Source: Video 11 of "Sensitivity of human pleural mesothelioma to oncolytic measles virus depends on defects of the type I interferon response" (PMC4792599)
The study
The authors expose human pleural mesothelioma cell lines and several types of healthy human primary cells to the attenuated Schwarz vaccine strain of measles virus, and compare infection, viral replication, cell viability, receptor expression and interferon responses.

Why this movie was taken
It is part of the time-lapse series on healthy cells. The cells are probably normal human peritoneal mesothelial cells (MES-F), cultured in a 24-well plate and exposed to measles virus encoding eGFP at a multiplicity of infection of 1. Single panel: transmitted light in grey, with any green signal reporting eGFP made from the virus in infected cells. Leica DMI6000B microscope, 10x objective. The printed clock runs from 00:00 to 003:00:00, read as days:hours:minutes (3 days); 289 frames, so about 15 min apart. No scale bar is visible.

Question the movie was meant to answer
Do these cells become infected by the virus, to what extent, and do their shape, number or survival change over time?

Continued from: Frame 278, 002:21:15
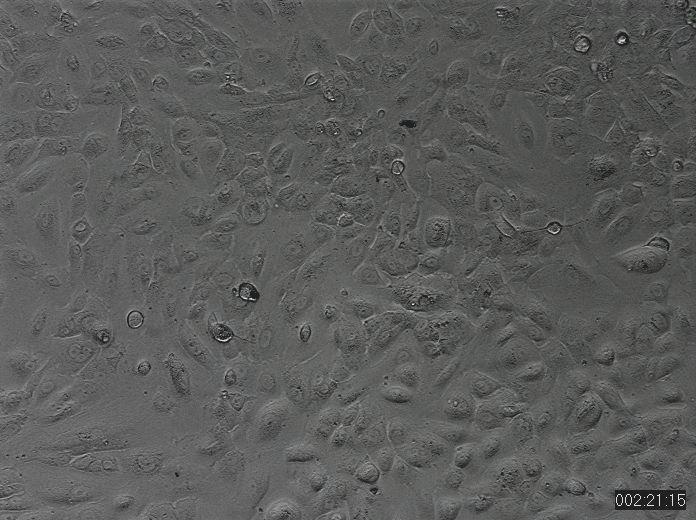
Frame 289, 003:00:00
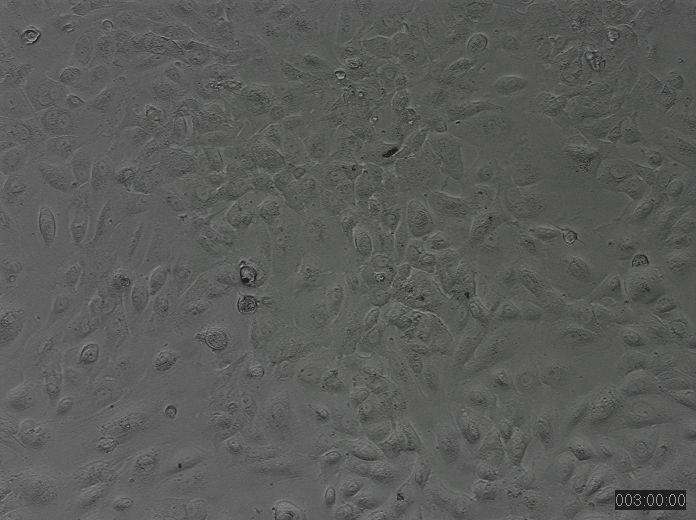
The mesothelial layer ends three days still attached and remodelling, with no infected cell in view. eGFP stays absent from 21:15 through 00:00 on day 3, and lumpy, dark remnants lie where the last positive cells lost their signal, so their death is more likely than a lasting detection fault. No neighbour of these remnants has become visibly positive, though a few hours would be too short for new expression to show.

Dark cells keep moving. Left of centre, the compact, darkly granular cell followed since the first day moves up against the debris-bearing sphere by about 23:30, but their outlines stay separate, so this is contact rather than evident fusion. On the right, the tethered round cell becomes angular by 23:00 and is compact again by 00:00 with fine processes still attached, so its re-adhesion is not settled. A left-hand sphere is no longer distinct by 23:00 and may have flattened or detached.

Overall, a few cells expressed viral genes, then rounded and lost their reporter, without a clear syncytium. Inefficient entry or interferon restraint could explain this; an uninfected control is needed to judge the dark-cell losses.

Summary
These cells, probably human peritoneal mesothelial cells, form a mobile, near-continuous layer. They crawl and exchange contacts by 01:45 and repeatedly contract, round up and respread, as at 11:15–12:15, probably through actomyosin tension and adhesion turnover. Even long rounding can reverse: one cell stays a sphere from 03:00 for about fifteen hours, probably respreads as a dark, granular spindle by 001:00:15, and is still contracting on day 2. Other cells bleb, crumble or shrink, which suggests death.

From other work, vaccine measles virus enters mainly through CD46 (PMC5035964) and its polymerase works in the cytoplasm, so eGFP marks viral gene expression rather than binding. The first eGFP appears in one spread cell at about 001:04:15–04:45. Its total signal rises until about 09:45 and then levels off while the cell rounds up, so contraction concentrates the reporter. The eGFP vanishes between 14:00 and 14:15 while the cell body stays in place. Three more positive cells appear from about 002:06:00. Two round up and lose their eGFP the same way, by 19:00 and 20:15, leaving lumpy remnants; the third rounds up and leaves the field. Leakage through a ruptured membrane is the best explanation. No clear syncytium forms, and the layer is still attached at 003:00:00.

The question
The movie answers most of it. Some cells become infected, but very few: about four eGFP-positive cells among hundreds (001:04:15–14:00 and 002:06:00–20:00). All four round up, and three lose soluble eGFP abruptly in view, 10 to 14 hours after it became detectable in the two that can be timed, so infected cells probably die, though no death marker shows it. Most cells remain attached; the layer covers the surface at both 03:30 and 003:00:00, without visible mass loss. Cells were not counted, and the low contrast at 00:00 makes it a poor baseline. Scattered dark cells round up, bleb or shrink, some before any viral effect is likely. Without an uninfected control or death marker, the virus's part in those losses, and the reason for the low infection, stay unresolved. In other work, normal mesothelial cells carried less CD46 than most mesothelioma lines tested, and fusion rises steeply above a CD46 threshold (PMC5609906), so poor entry and poor fusion are plausible beside interferon.

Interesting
1. Viral expression comes in two episodes, the second about 16 hours after the first positive cell loses its eGFP, and two of its three cells lie near that place. This could be a second round of infection or slow expression from the inoculum; with so few moving cells, confidence is low. Adding a fusion inhibitor after entry would block new infections but spare slow starters; blocking interferon signalling would test restraint.

2. Dark cells round up reversibly and rarely, if ever, divide. About two dozen rounding episodes, some from the same cells, gave no daughter pair, whereas 7 of 12 did in another culture of the same series. One cell was two-lobed at 19:15–20:00 and then single again, perhaps a failed cytokinesis or a bleb. Reversibility is fairly secure; rare division is moderately so. A nuclear label, EdU and a myosin inhibitor would separate the possibilities.

3. Crawling cells appear to carry dark debris (001:18:15–002:03:15 and 002:18:15–003:00:00). Surface attachment or uptake could explain it; confidence is moderate for carriage and low for uptake. Labelled debris with confocal imaging and an acidity-sensitive dye would test this, and whether remnants of ruptured infected cells pass on virus.

